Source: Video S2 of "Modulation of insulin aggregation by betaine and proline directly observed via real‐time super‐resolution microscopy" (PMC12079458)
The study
The authors incubate human insulin (5 mg/mL, pH about 1.7, 45°C, no shaking, conditions chosen to favour spherulites) with or without betaine or proline, and follow individual aggregates by REPLOM, a real-time super-resolution method. There are no cells.

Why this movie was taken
It is a representative single aggregate, by its caption with 500 mM betaine. About 1 in 10,000 insulin molecules carries Alexa Fluor 647; binding events are localised by TIRF on poly-L-lysine glass after hours of pre-incubation to skip the lag phase. SEMORE software isolates each aggregate. The frames are plots: three maps above and a graph of size against frame below. The paper does not explain the panels; the upper left and middle probably show localisations and the right a filled area mask. Map axes are probably nm, though the graph says "Size in pixels". Acquisition was 30 ms exposure, then a 30 s wait, per frame; no clock is printed.

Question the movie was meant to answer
How do the shape and area of one insulin aggregate change over time with this ligand present?

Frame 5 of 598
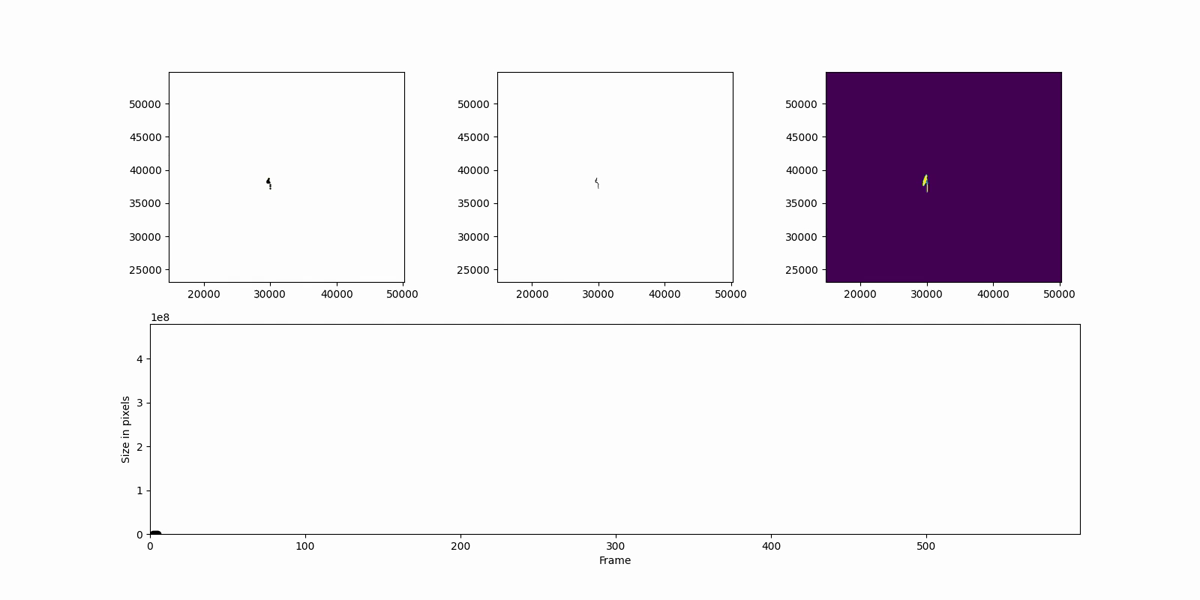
At low pH and 45 °C, human insulin loses its protective hexamer assembly and partly unfolds, exposing segments that can stack into cross-β amyloid. From other work, a slow nucleation step is followed by fast addition of insulin to fibril ends, and when new fibrils keep branching off existing ones the product is a spherulite, a roughly radial ball of fibrils. Betaine, if this is indeed the 500 mM sample, is an osmolyte usually excluded from protein surfaces. In stirred insulin at pH 2, 50–250 mM betaine lowered the amount of fibril without delaying its onset (PMC4663473), so it could act on nucleation, branching or growth. The experiment asks how one aggregate's shape and area change in its presence. Only about one insulin in 10,000 is labelled, so each localisation samples many unseen additions near the glass.

About two and a half minutes into recording, after hours of pre-incubation, the aggregate is just a small precursor. Its localisations form a compact cluster with a short tail of two or three more, about 1.7 µm long in all (the graph's opening frames label area in nm²), and its area is close to zero. The tail suggests an early fibrillar piece, but with so few binding events a rounder core could also look linear, and the thin line in the mask is probably just the fit to those few points. No radial symmetry is visible yet.

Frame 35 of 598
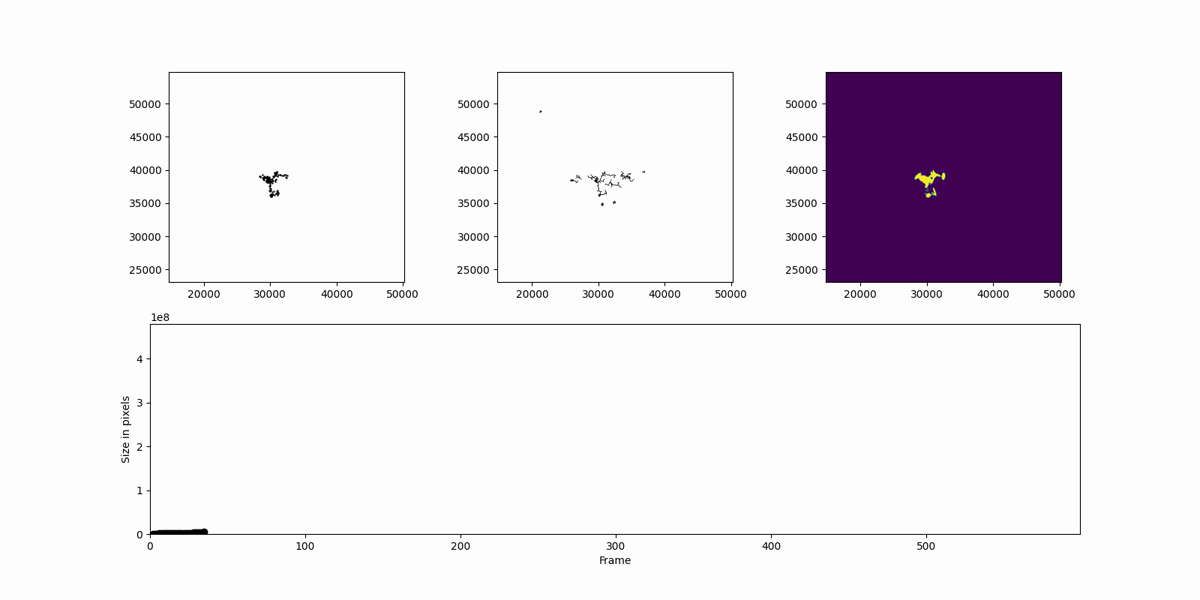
The aggregate is changing from a small precursor into a branched, lopsided cluster as insulin binds at several places around it. For the first ten minutes or so its core barely changes after a small early thickening. In the last few minutes it gains an arm on one flank and a patch below, reaching roughly 4–5 µm across if the axes are nanometres. Area rises only slightly and stays near zero on this scale.

The middle map, probably including localisations not yet assigned to this aggregate, shows separate clusters several micrometres away well before the core reaches them. New fibrils may therefore be branching from stretches too sparsely labelled, or too far above the glass, to register. Independent seeds growing nearby would look similar. Some of the recent spread could thus be the analysis linking neighbouring clusters rather than fibril tips advancing. Several arms fit early branching, but growth is still uneven, and without a control it cannot be attributed to betaine.

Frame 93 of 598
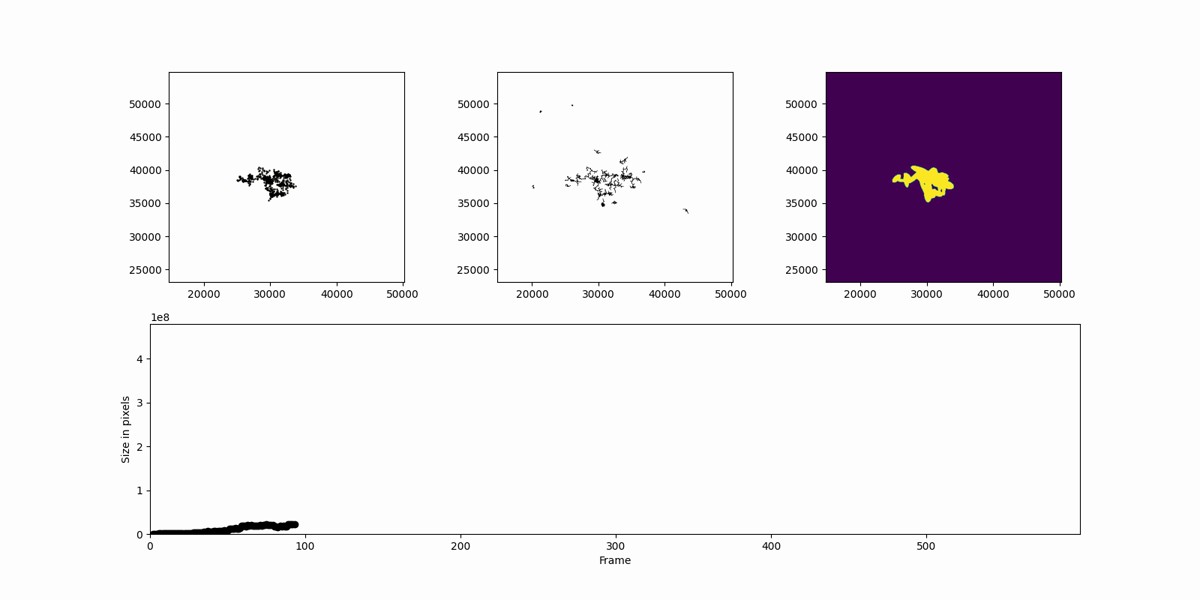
The aggregate widens over these 29 minutes mainly because neighbouring fibrillar pieces are counted with it, while fresh insulin fills ground within and beside them. Little changes for the first five minutes or so. New binding then closes much of the space between the core and its lower arm, consistent with side branching, though overlapping fibrils or the mask bridging gaps could look similar. The counted width doubles from about 4.4 to 9 µm, but just over half of the newly counted localisations were already in the middle map at frame 35. Area rises to about 0.2 × 10⁸ (about 20 µm² with nm axes) by frames 60–75, then nearly levels off.

The dip at about frames 79–87 is probably not dissolution. One flank's arm, counted since about frame 58, leaves the assigned aggregate at 79 while its localisations persist in the middle map. The opposite arm joins at 88, but its cluster was already there at frame 35. In the published form of this analysis, the aggregate is the largest group of localisations linked across gaps under 400 nm (PMC9392779), so whole pieces can switch in or out between frames. Outside the existing pieces, truly new localisations appear mainly above the core, with a few isolated ones farther away that may be independent seeds or nonspecific binding to the glass. The outline is still lopsided, with no clear radial symmetry.

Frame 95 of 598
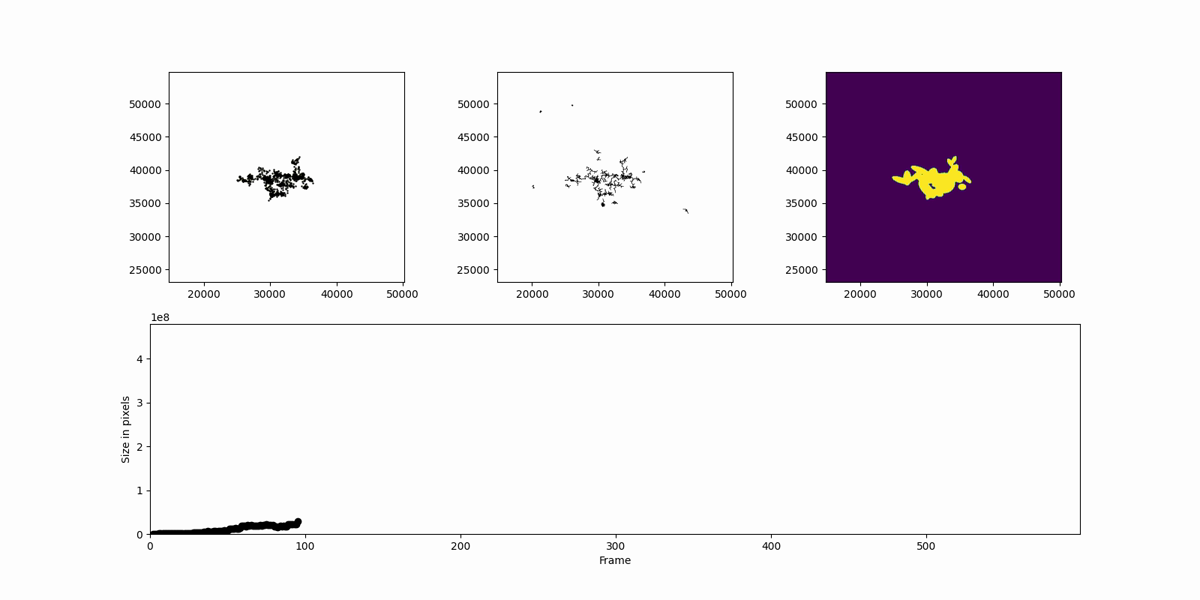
The aggregate probably grows very little during this minute. Its jump in extent comes from neighbouring fibrillar material being counted as part of it. One flank reaches about 2–3 µm further at frame 94, and an outlying branch above that side joins at frame 95. Essentially all the newly counted localisations were already in the middle map at frame 93, so fibril tips did not advance that far within a minute. The flank is the region of the arm that dropped out at frame 79, and its return supports reading that dip as reassignment, not dissolution.

A few insulin bindings at the junctions may have closed the last gaps, as expected if hidden, sparsely labelled fibrils already connect these pieces; independent seeds meeting the core would look the same. The middle map does gain a small new cluster between the core and a patch above it. The mask's area rises from about 0.21 to 0.29 × 10⁸, two-thirds of it at frame 94 when the flank joins and the rest at 95 with the branch; the graph follows one frame later. This step therefore records linking and does not measure growth rate.

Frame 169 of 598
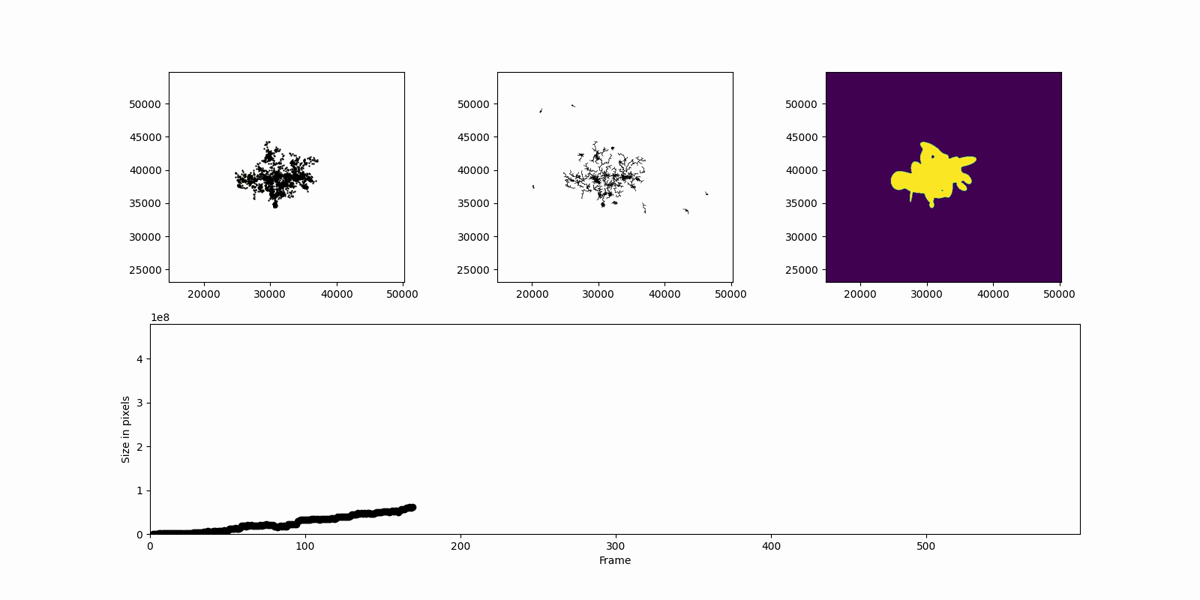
Insulin keeps adding to the aggregate over these 37 minutes, thickening its interior and building out its upper side, so the lopsided patch is becoming a rounder, many-armed body. Its width barely changes from about 12 µm, while its height rises from about 6 to nearly 10 µm with nm axes. Dense new localisations between existing arms fit repeated side branching, an early step toward a spherulite, though the outline is not yet radial.

Area roughly doubles to 0.6 × 10⁸, with near-plateaus and faster rises around frames 120–135 and after 160. Some of this is still linking: the lower tip counted by frame 107 and part of the upper patch counted by 169 were already in the middle map at frame 95. Linking supplies only about a fifth of the newly counted localisations, however; most are genuinely new.

The older distant specks hardly grow, but new ones appear beyond the lower right flank by frame 169. They cannot separate hidden branches from independent seeds. The analysis first selects the localisations it considers one aggregate (PMC10897458), so the map probably omits unrelated binding elsewhere, and apparent concentration around the body may partly reflect that selection.

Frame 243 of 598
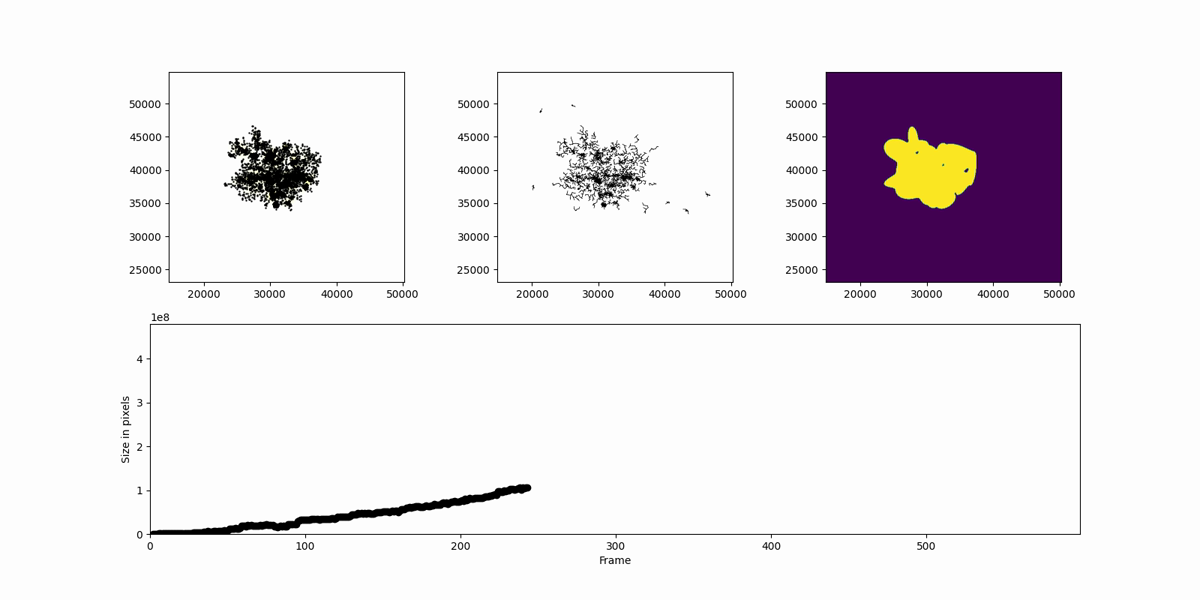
Insulin keeps adding within and around the aggregate over these 37 minutes, turning the many-armed body into a compact, roughly rounded one. The gap between the right-hand arm and the core closes gradually, with hardly any holes left in the mask by frame 231 and only small ones at 243. Meanwhile the outline reaches about 14 by 12 µm with nm axes. This fits continued side branching into open space, the expected route to a spherulite, although TIRF sees only the layer near the glass.

Area rises from 0.6 to just over 1.0 × 10⁸, faster than in the previous 37 minutes. As an equivalent circle, however, the radius gains about 1.4–1.5 µm in both intervals. Growth limited to a lengthening perimeter would behave this way, but gap filling and linking also contribute. The small step near frame 223 coincides with the upper flank patch joining; parts of that patch were already in the middle map by frame 181. The old distant specks remain small, while a few new unassigned clusters appear closer to the lower and right-hand edges, where the next branches or separate seeds could be forming.

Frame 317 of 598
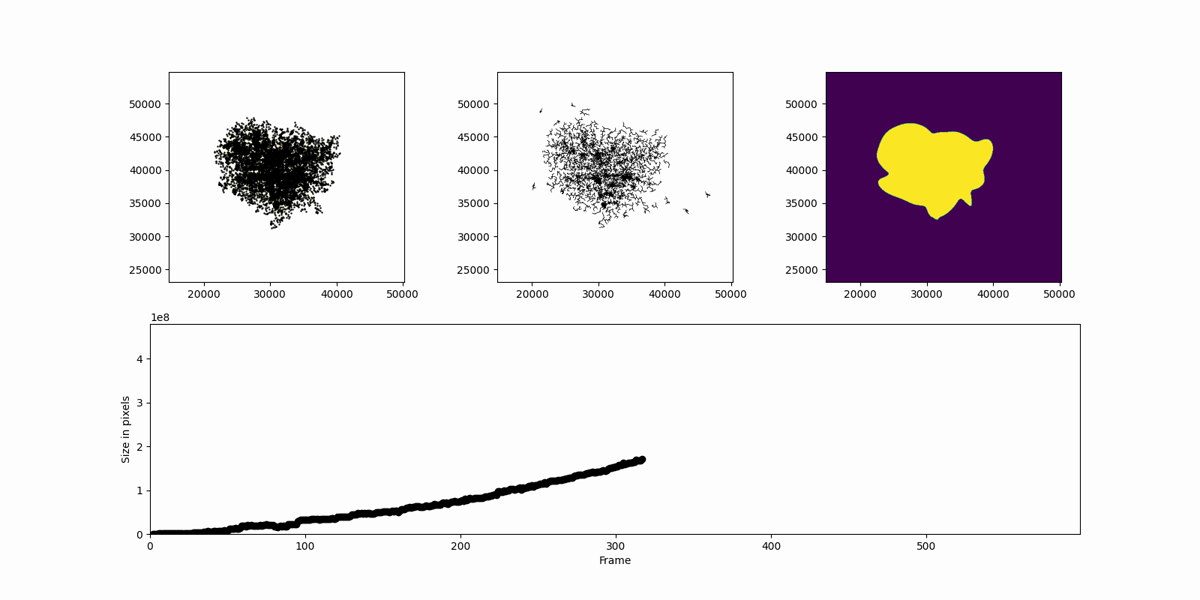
Insulin is still adding all around the aggregate's edge, and the body is spreading outward on every flank as a dense, roughly rounded but still lobed patch. Its outline grows from about 14 by 12 to 17 by 14 µm if axes are nanometres. The mask's holes disappear by about frame 280 and the upper notch largely closes by 305, so gap filling now adds little and outward growth dominates.

Area climbs smoothly from just over 1.0 to 1.7 × 10⁸. The equivalent radius gains about 1.6 µm, slightly more than in either previous interval. This fits addition at fibril ends and branches around a lengthening edge, with no sign that soluble insulin is running out.

Linking still contributes: the lower-right piece joining by 305 was already in the middle map at 243. The lower tip, however, appears only around 268 and joins by 292, and the left flank holds new localisations. New, unassigned clusters just above the body at 317 probably mark the next branches, although separate seeds are possible.

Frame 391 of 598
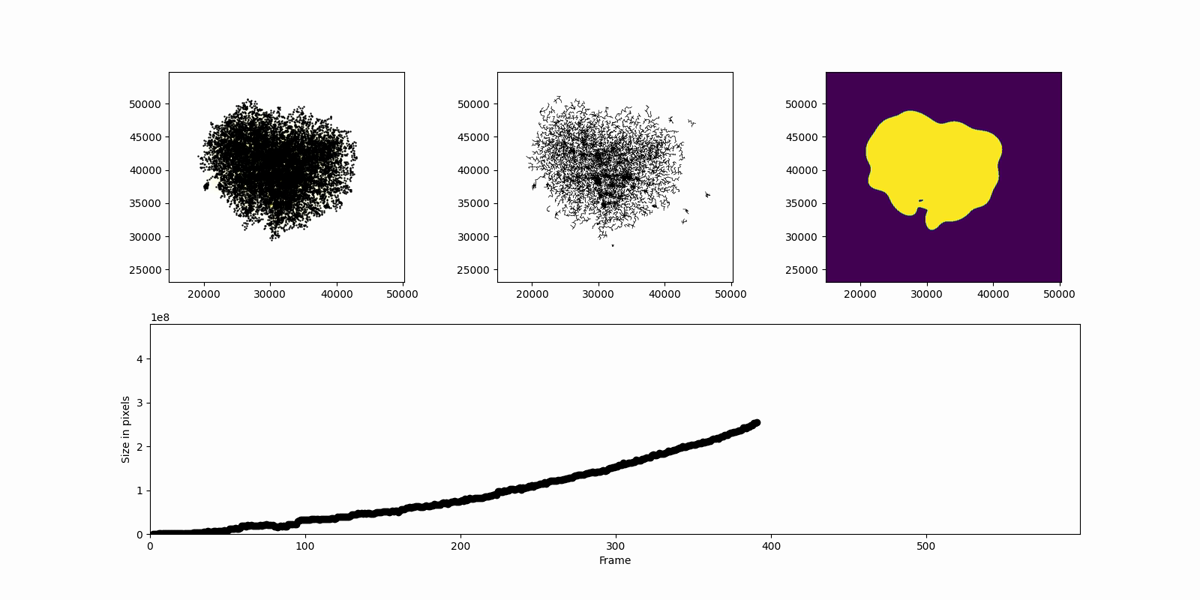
Insulin is still joining fibrils around the whole edge, and the front advances on every side. The outermost localisations move out by about 2.5–2.7 µm on both flanks and the top, and nearer 1.8 µm at the lower tip. The outline becomes smoother as shallow indentations fill, but the mask is hardly less elongated. A shallow cleft still separates the two upper lobes, a trace of its uneven start.

Area rises from 1.7 to about 2.55 × 10⁸, slightly slower around frames 342–366 and faster at the end. The mask's equivalent radius gains about 1.65 µm, at least as much as before, and the footprint of all localisations counted with the aggregate gains about 2.3 µm. In other insulin spherulites a constant radial rate is read as attachment-limited, while a diffusion-limited radius slows as it grows (PMC9392779). The advance here does not slow, which favours attachment and branching at the edge setting the pace.

The clusters above the body at 317 have been absorbed, as expected for emerging branches, though seeds would merge too. The old speck beyond the lower left flank is also linked by 391; in all, about a fifth of the newly counted localisations were there before. The lower notches and tiny hole in the mask come and go while localisations persist there, so they are probably not fibril loss.

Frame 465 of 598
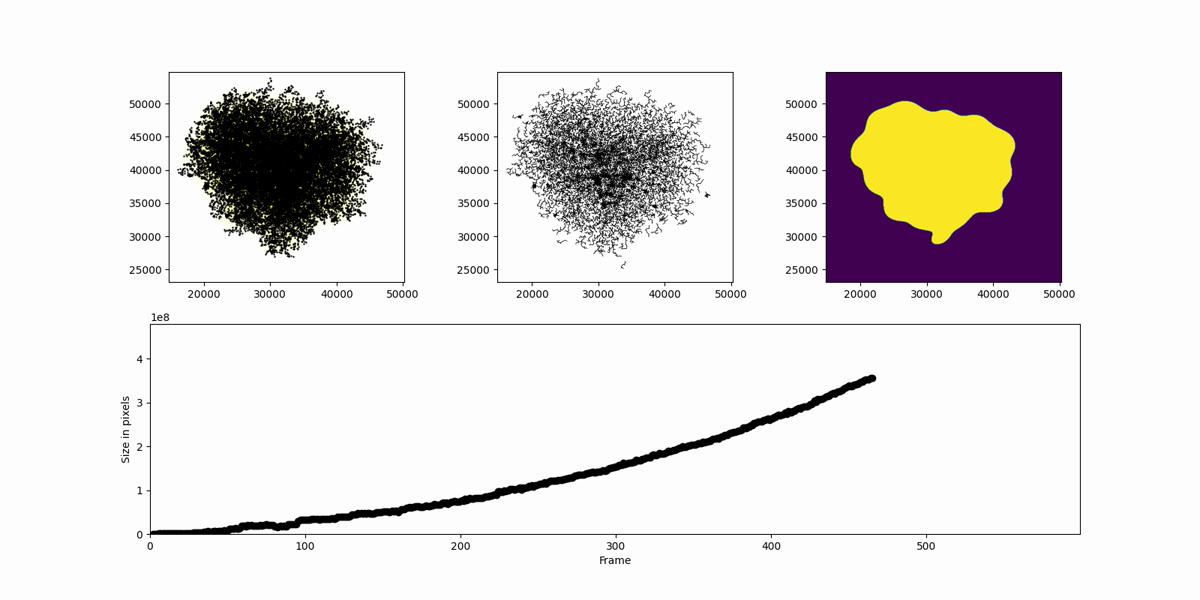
Insulin is still being added around the whole periphery, and the aggregate is closer to the rounded outline expected of a spherulite. The outermost localisations advance about 2.6–3.8 µm, clearly more than the mask edge, so a widening margin of sparse binding lies outside the mask. In the published form of this analysis the mask keeps only ground above the average localisation density (PMC9392779), so it leaves out sparse margins by design. A dense core with a low-density outer zone is nevertheless known in insulin spherulites, so the margin may well be young, loosely packed fibrils.

New localisations bridge most of the cleft between the upper lobes by about frames 440–453, though the mask keeps a shallow dip. Fibrils branching from both sides could meet there. The lower end stays tapered, with fingers that mostly merge by 465, so the uneven start is not fully erased.

Area rises from 2.55 to about 3.55 × 10⁸, adding 1.6 µm of equivalent radius, as before; the whole footprint gains about 2.5 µm. By either measure growth has not slowed, which supports a pace set at the edge, with no clear sign of insulin depletion. Linking adds only about a seventh of the newly counted localisations, and an old speck beyond the lower right flank remains separate. The densest core clumps keep their positions, consistent with a body fixed to the glass and growing outward.

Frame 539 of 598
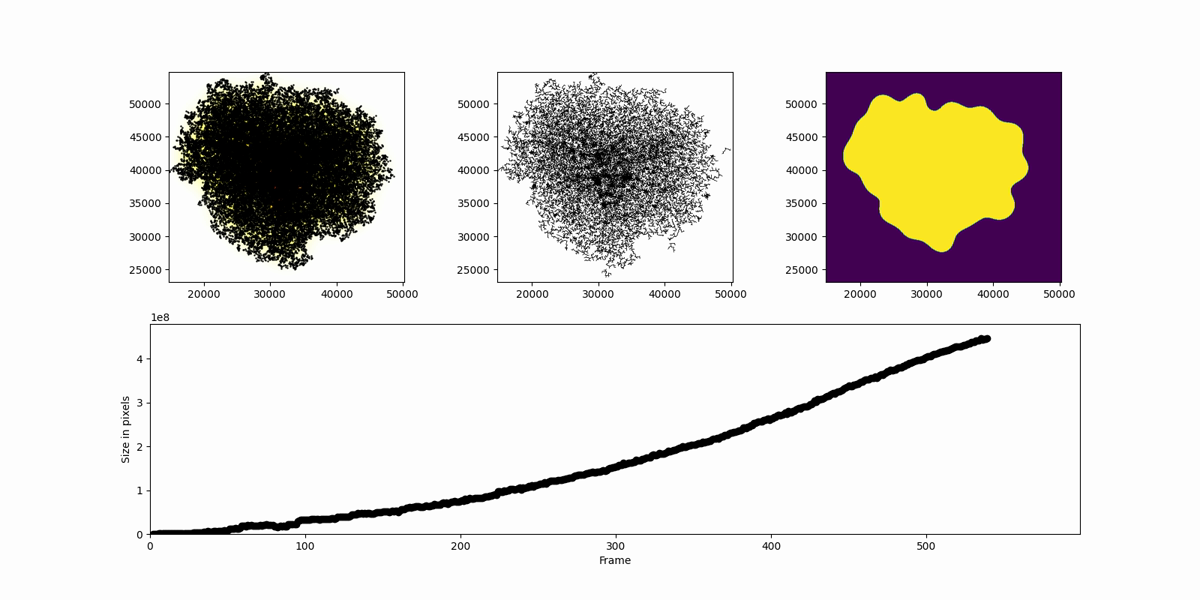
Insulin is still being added around the whole edge, but the aggregate's expansion is slowing for the first time since it became a compact body. Area rises from 3.55 to about 4.45 × 10⁸, adding roughly 1.3 µm of equivalent radius against 1.6 before. The curve bends mainly after about frame 490–500, although the edge is longer than ever. The footprint of all localisations slows as well, so a tighter mask is not the main reason.

New binding also becomes rarer inside the body. In ground still empty of localisations, 3–9 µm from the centre, new ones appear about a third to a half less often after about frame 475–505 than before, while the edge zone slows slightly later. Crowding of fibril ends at the front alone would not lower binding in the interior. Falling soluble insulin, or fewer detectable labelled molecules, would lower both, so a shared supply limit becomes more plausible, though depletion is not established.

The outermost localisations move out only about 1–2 µm. The lower tip's reach by frame 502 partly reflects linking, since a cluster was already there at 465; afterwards the tip mostly broadens. A notch persists beside it, so the body is rounded but still lobed. A few unassigned clusters beyond the right flank and lower tip show that some binding continues at the front.

